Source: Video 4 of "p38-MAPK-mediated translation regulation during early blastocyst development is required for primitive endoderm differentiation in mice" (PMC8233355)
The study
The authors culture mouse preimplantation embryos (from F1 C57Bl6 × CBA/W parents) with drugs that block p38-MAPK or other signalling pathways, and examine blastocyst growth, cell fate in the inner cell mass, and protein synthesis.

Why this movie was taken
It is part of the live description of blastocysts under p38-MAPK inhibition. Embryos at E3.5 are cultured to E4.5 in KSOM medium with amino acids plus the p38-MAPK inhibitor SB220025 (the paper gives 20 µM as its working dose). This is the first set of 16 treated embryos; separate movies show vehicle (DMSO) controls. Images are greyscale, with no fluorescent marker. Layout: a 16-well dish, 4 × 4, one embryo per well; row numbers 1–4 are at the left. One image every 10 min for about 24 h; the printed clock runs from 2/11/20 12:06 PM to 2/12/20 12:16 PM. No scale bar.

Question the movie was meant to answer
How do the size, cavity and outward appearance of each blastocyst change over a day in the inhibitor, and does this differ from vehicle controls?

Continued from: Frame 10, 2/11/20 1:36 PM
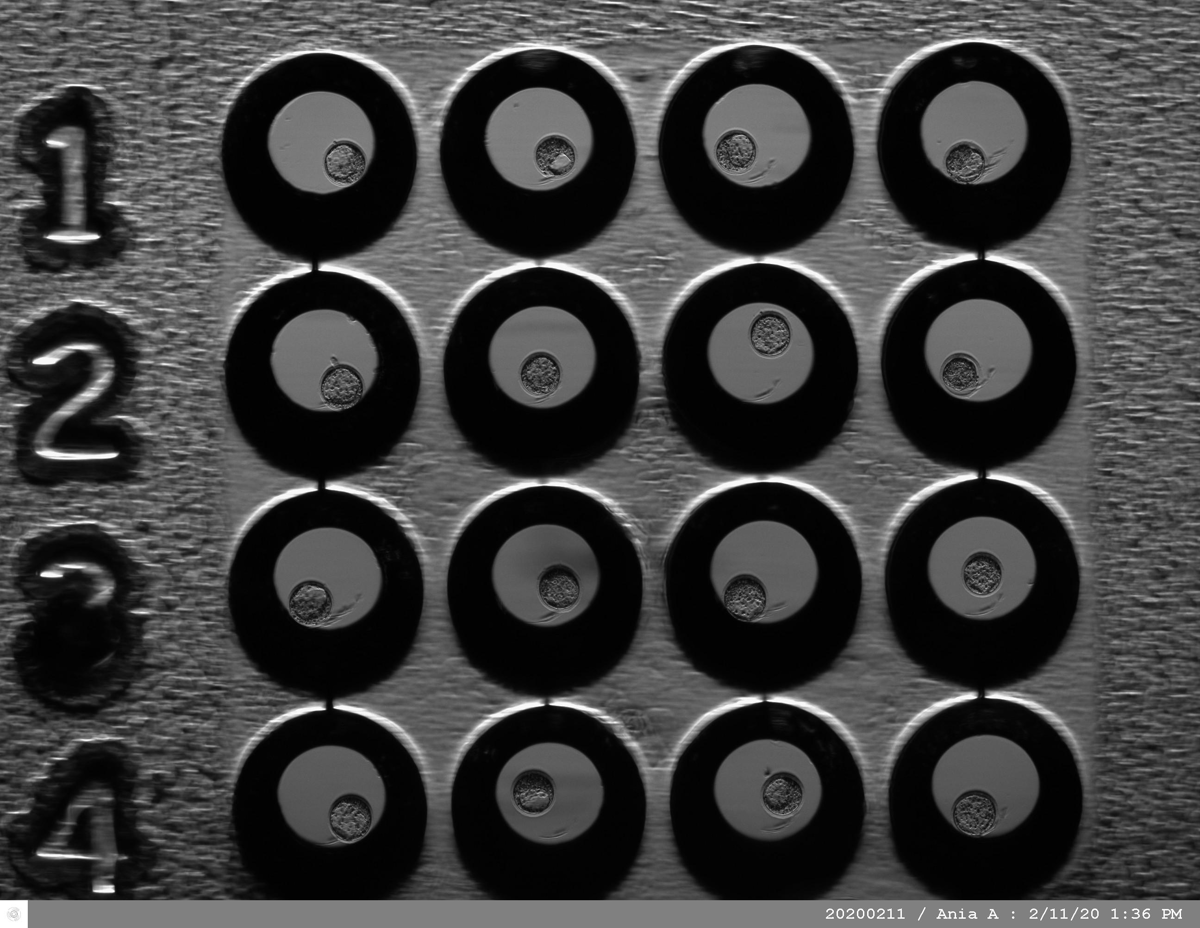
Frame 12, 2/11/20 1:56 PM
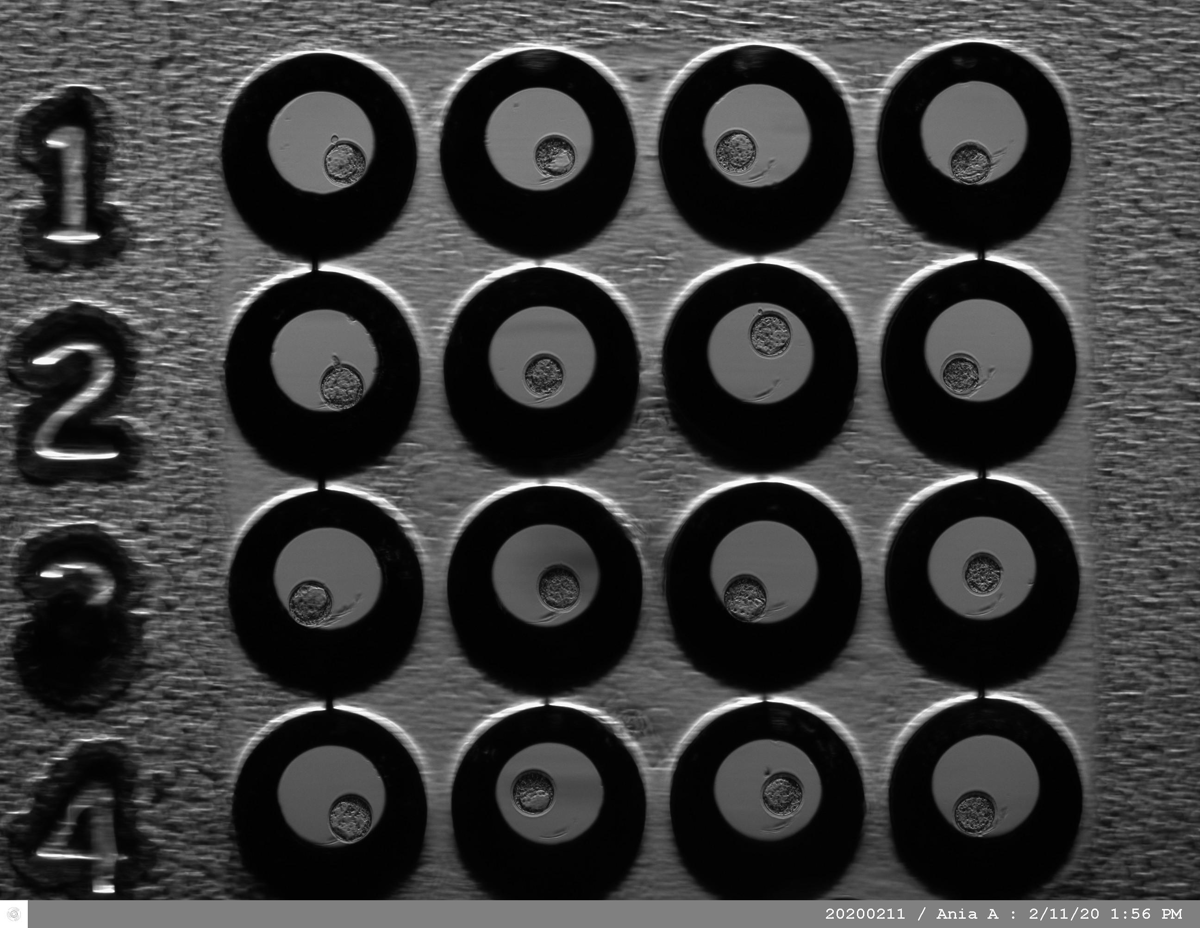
The trophectoderm of the second embryo in row 1 is refilling its cavity: the smooth area broadens and the embryo regains about 2% in width over these twenty minutes. Its junctions have probably resealed. The fourth embryos of rows 1, 2 and 4 stay compact, with no recovery yet, and the fourth of row 3 joins them, narrowing by about 4% between 1:46 and 1:56 PM.

Other embryos keep filling. The first and third embryos of row 2 and the first of row 1 widen, and the first embryo of row 3 now shows a broad smooth cavity on the side where its patch had faded.

The buds on the three enlarging embryos grow outward from the zona, from specks to stalked bodies. Growth from a fixed point during swelling favours material squeezed out through a hole over attached debris, though no marker shows whether it is whole cells. The second embryo of row 2 shifts slightly and stays granular.

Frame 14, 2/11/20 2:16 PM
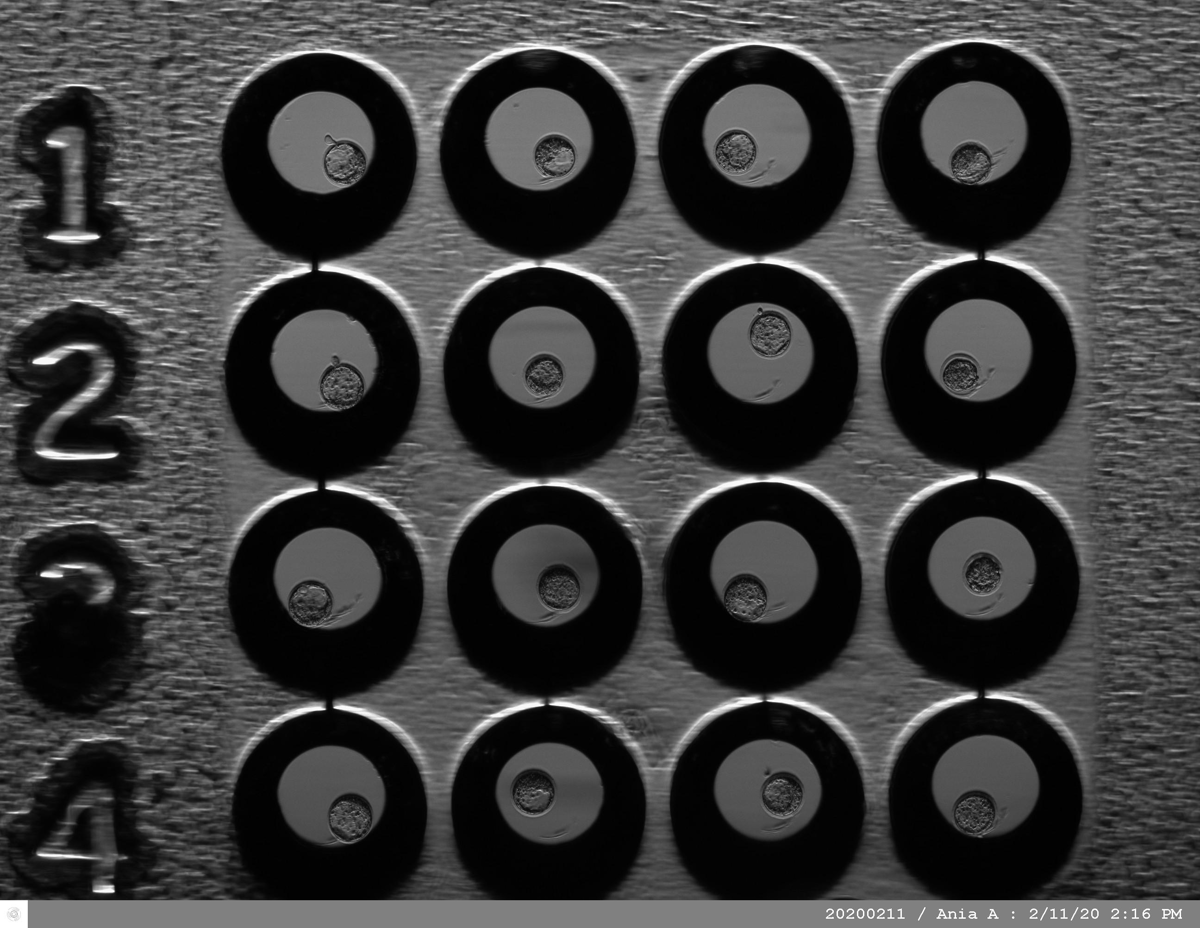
The embryos are splitting into two groups, some still swelling and some held compact after losing fluid. The first and third embryos of row 2 and the first of row 1 keep widening, and the second embryo of row 1 has regained much of its lost width, so its trophectoderm has resealed and is pumping. The cleft in the second embryo of row 4 has opened into a broad smooth cavity, and the first embryo of row 3 keeps a large one.

The fourth embryos of rows 1, 2 and 3 stay small; that of row 2 lies beneath an obvious gap. The second embryo of row 2 also narrows slightly and stays granular.

The body on the first embryo of row 1 stretches into a thin, bent process, while those on the first and third embryos of row 2 remain short. Continued outflow through a narrow hole would fit.

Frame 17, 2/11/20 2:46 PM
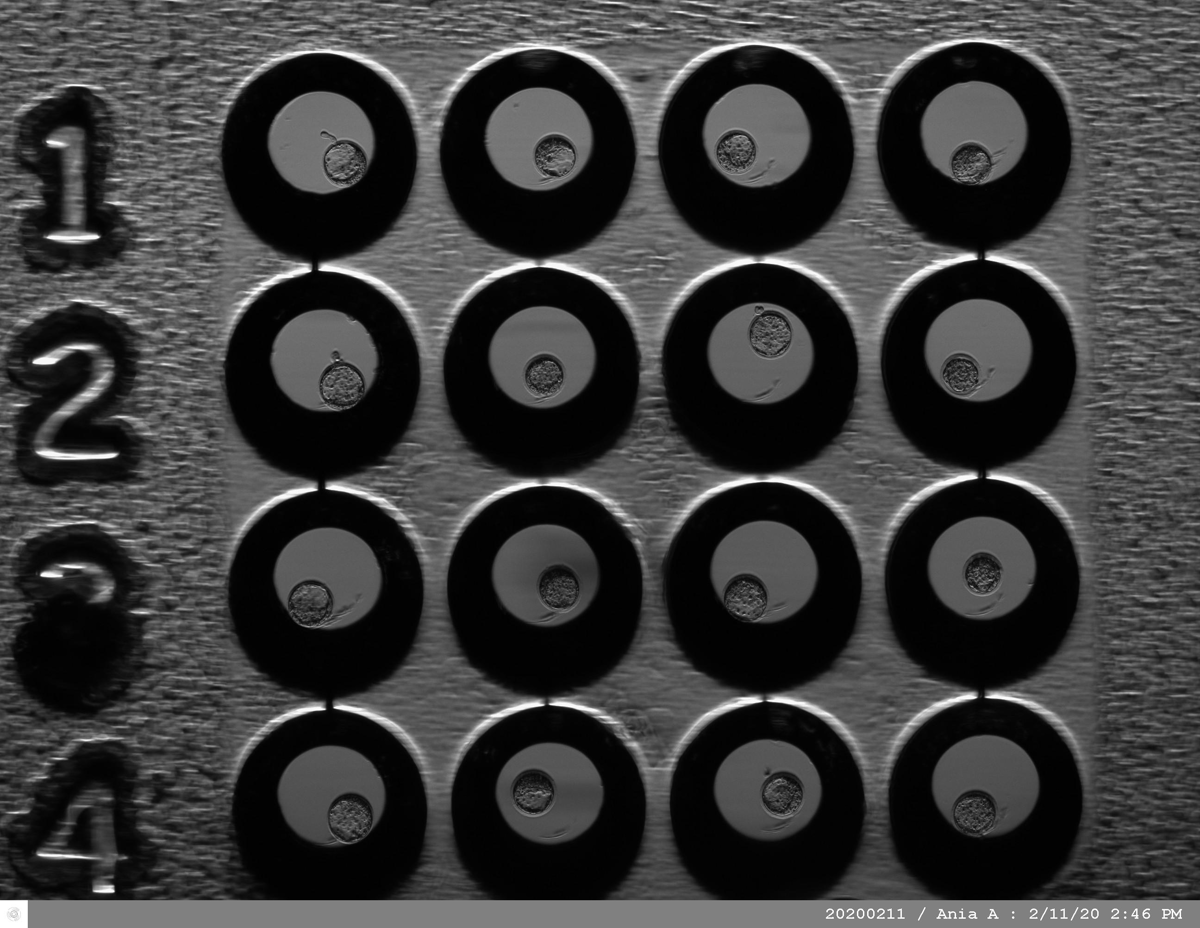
Net filling continues in the embryos whose trophectoderm is still sealed. The first and third embryos of row 2, the first of rows 3 and 4 and the second of row 1 all widen further; the first of row 2 is now about 12% wider than at noon. p38-MAPK inhibition has not blocked expansion over the first 160 minutes, which agrees with published work in which SB220025 made no significant difference to blastocyst size at 4 or 8 hours (PMC3617173).

The fourth embryos of rows 1, 2 and 3 hold their reduced size without refilling, so recovery from fluid loss can take more than an hour.

The bodies outside the zona keep changing with the expanding embryos. The process on the first embryo of row 1 lengthens and bends, and the bodies on the first and third embryos of row 2 round up into paired lobes. Material leaving through a zona hole fits better than loose debris.

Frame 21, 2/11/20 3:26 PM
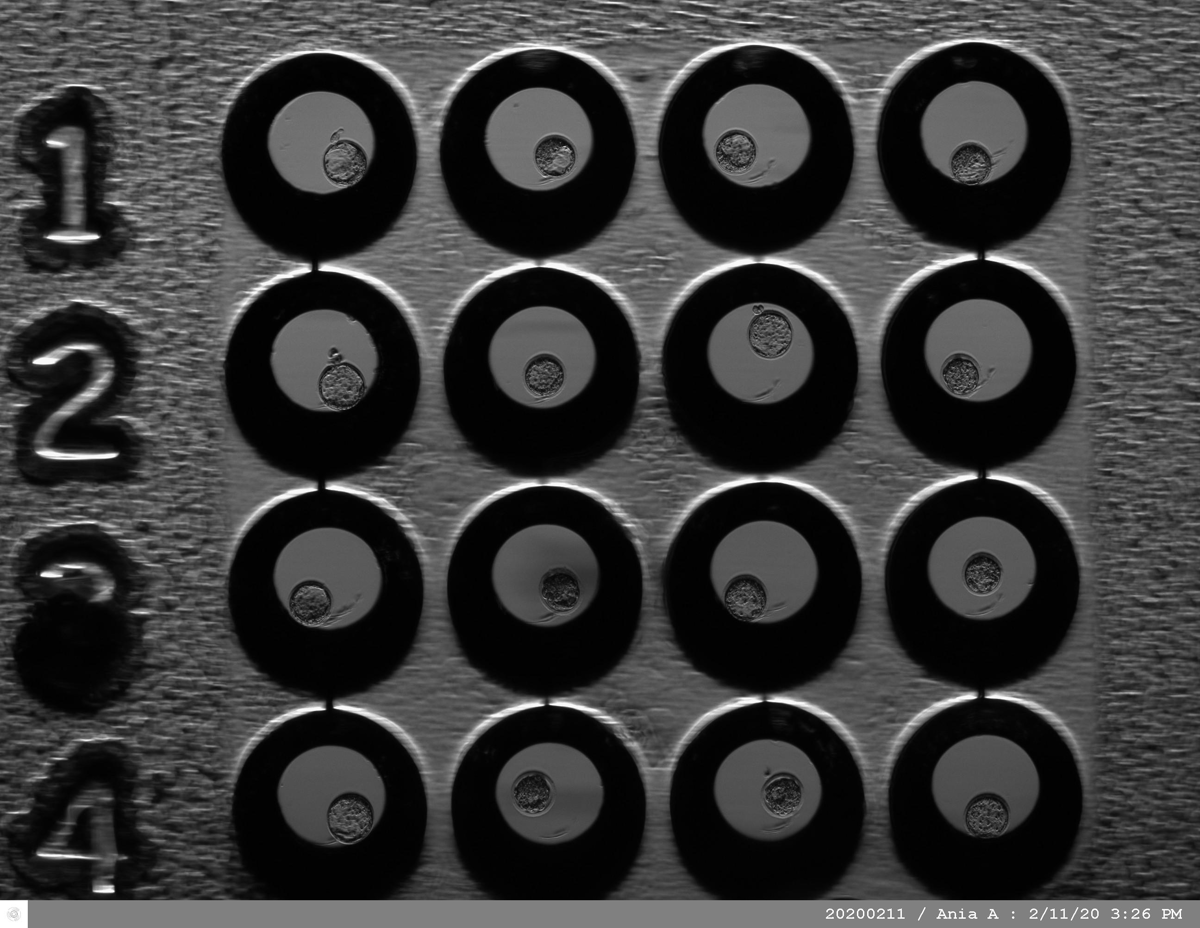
A second wave of fluid loss runs through the group. The second embryo of row 3 narrows between 2:46 and 3:06 PM, the second of row 4 draws in between 3:06 and 3:26 PM with its broad cavity gone and a clear gap beneath the zona, and the third of row 4 pulls away from its zona over the same period. These changes are complete within ten to thirty minutes, while filling took hours, so a leak or contraction of the trophectoderm is likelier than slower pumping. Whether the p38-MAPK inhibitor caused them cannot be told here.

The first embryos of rows 1, 2 and 4 and the third of row 2 keep widening, so the losses are not shared by all. Two bodies sit outside the zona of the first embryo of row 2, and the third carries a similar pair. Because they grew from buds as the embryos swelled, they are probably extruded material.

The fourth embryo of row 4 drifts slowly, most likely passively.

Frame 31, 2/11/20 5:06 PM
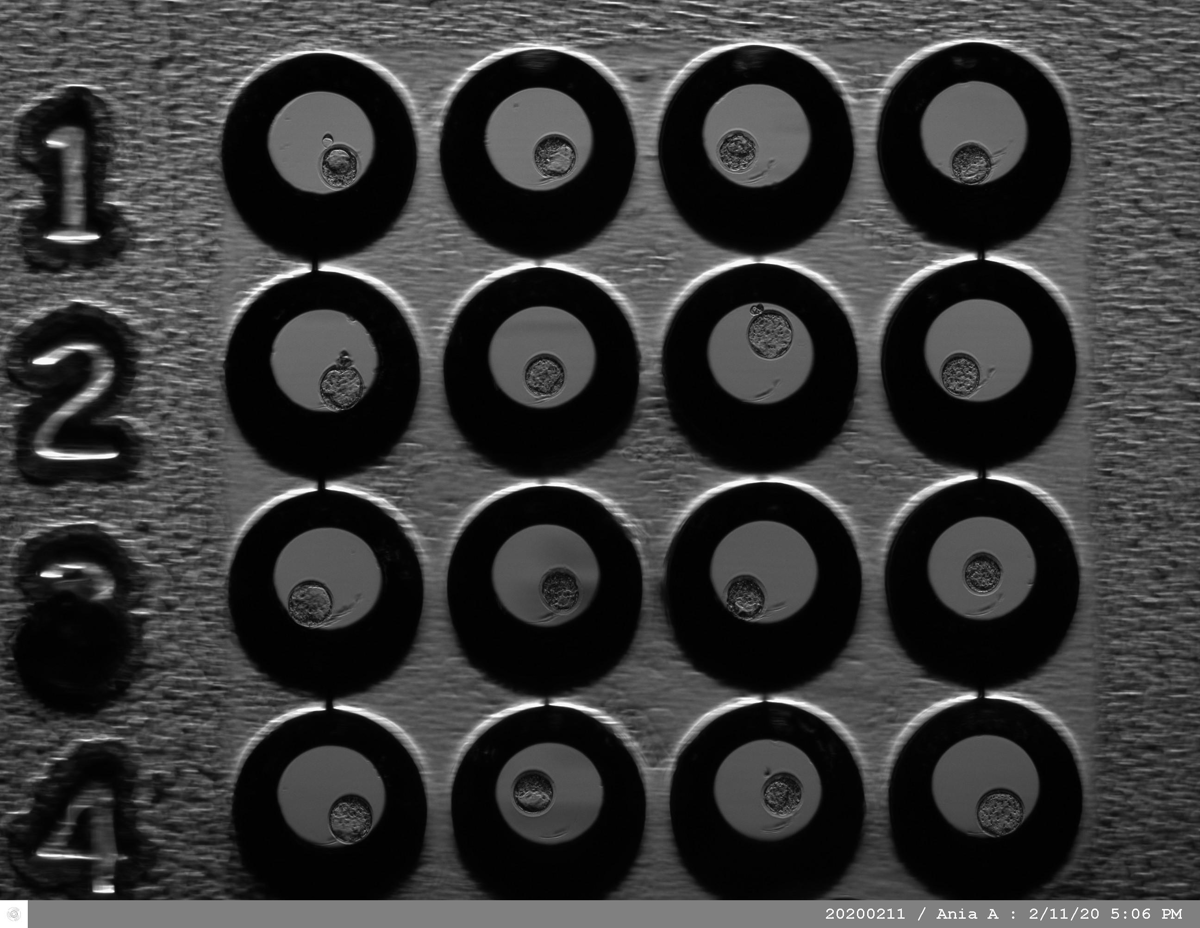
The trophectoderm of the first embryo in row 1 loses its fluid seal after hours of swelling. The embryo shifts and becomes less round; by 4:36 PM its cells are a compact mass with a wide gap beneath the zona, and they stay so. The zona outline shrinks too, as expected if cavity pressure had been stretching it. A junctional leak or actomyosin contraction could drive this; p38-MAPK inhibition is not shown to be the cause. The process outside its zona does not withdraw but rounds into a small bead, so some extruded material is no longer connected or cannot return.

The third embryos of rows 1 and 3 contract between 3:26 and 3:56 PM, and the first of row 2 narrows and becomes lobed at 4:56 PM.

Others gain fluid: the cavity of the second embryo of row 4 reopens from about 3:56 PM, the third of row 2 keeps enlarging, and the fourth embryos of rows 2 and 4 begin to recover.

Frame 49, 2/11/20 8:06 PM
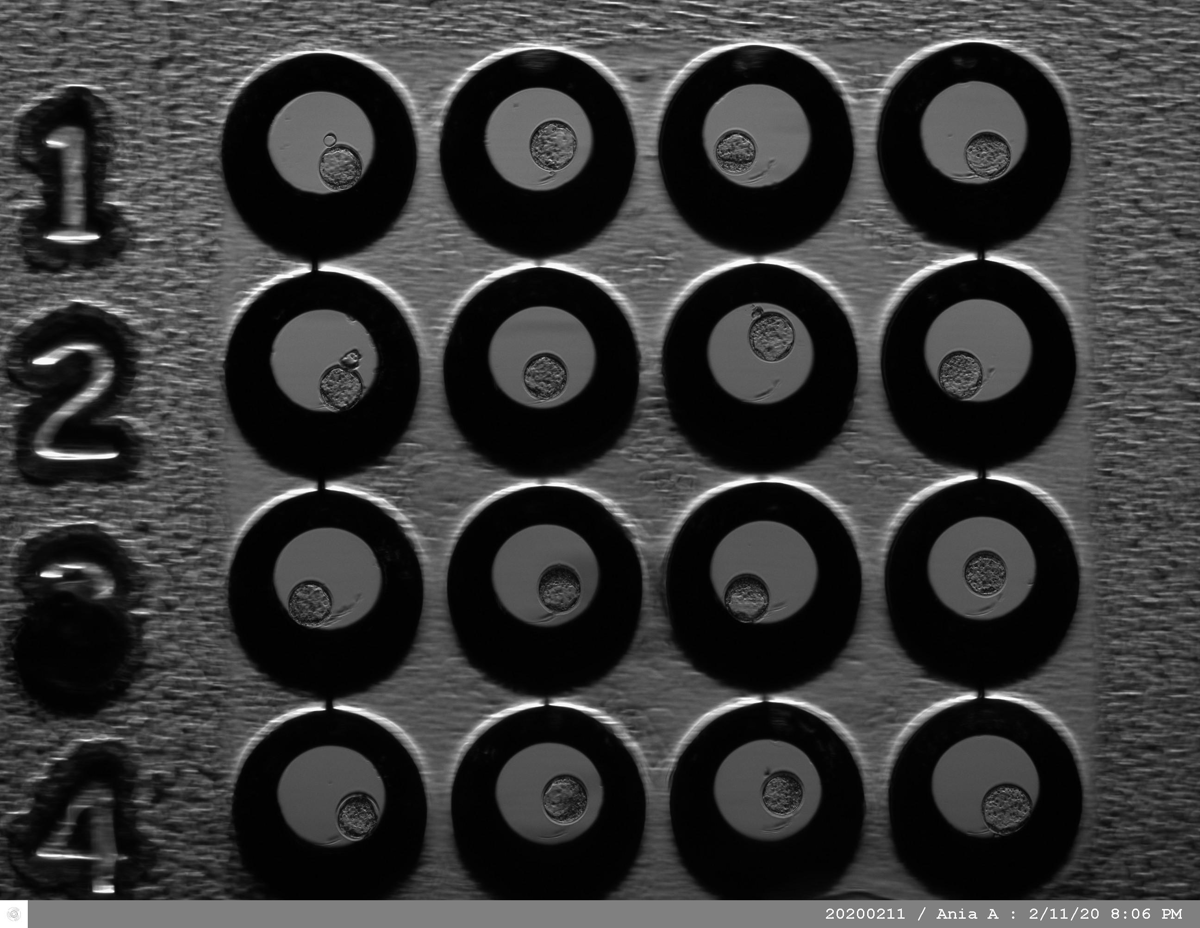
Most trophectoderm layers refill during these three hours despite p38-MAPK inhibition, and the group's mean width rises by about 5%. The first embryo of row 1 swells back to fill its zona, probably after its junctions resealed. The fourth embryos of rows 1, 2 and 3, compact since early afternoon, expand by about 7 to 13%, and the third of row 3 and second of rows 1, 2, 3 and 4 widen as well. Recovery therefore takes from an hour or two to many hours.

The first embryo of row 4 goes the other way: between 7:06 and 7:16 PM its cells draw in and a gap opens beneath the zona, and it has not refilled by 8:06 PM. The fourth embryo of row 4 probably loses some fluid around 6:10 PM and regains it. The second embryo of row 4, oval with a broad smooth cavity, rolls across its well. The first embryo of row 2 fills its zona again while the bodies beside it enlarge, as expected if they share its pressure.

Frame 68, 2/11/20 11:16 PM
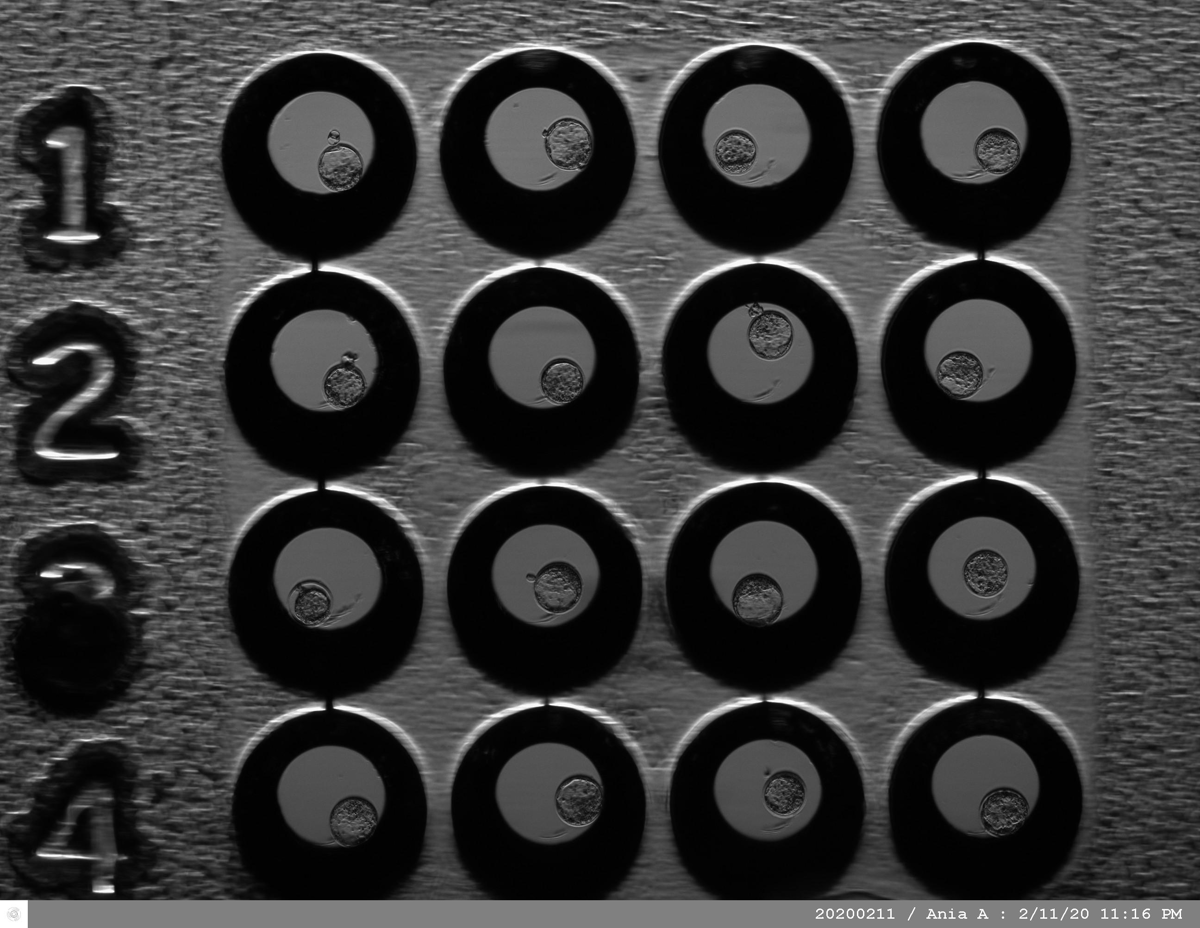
Trophectoderm layers keep filling in some embryos and failing in others, so the group's mean size levels off. The second and third embryos of row 3 enlarge over the three hours and show broad smooth cavities, the second of row 4 keeps its cavity, and the first of row 4 refills much of the space left by its shrinkage.

Four embryos lose fluid abruptly. The third of row 2 draws in at about 8:46 PM and recovers within roughly an hour; the fourth of row 1 opens a gap by 10:06 PM and mostly closes it; the fourth of row 4 contracts at about 10:30 PM; and the first of row 3 collapses between 10:16 and 10:36 PM into a small mass beneath a wide gap. That speed fits a junctional leak or contraction.

Small bodies become distinct at the zona of the second embryos of rows 1 and 3 while both are swollen, so cavity pressure may be pushing trophectoderm through zona holes. The bodies beside the first embryo of row 2 become smaller and denser as it narrows.

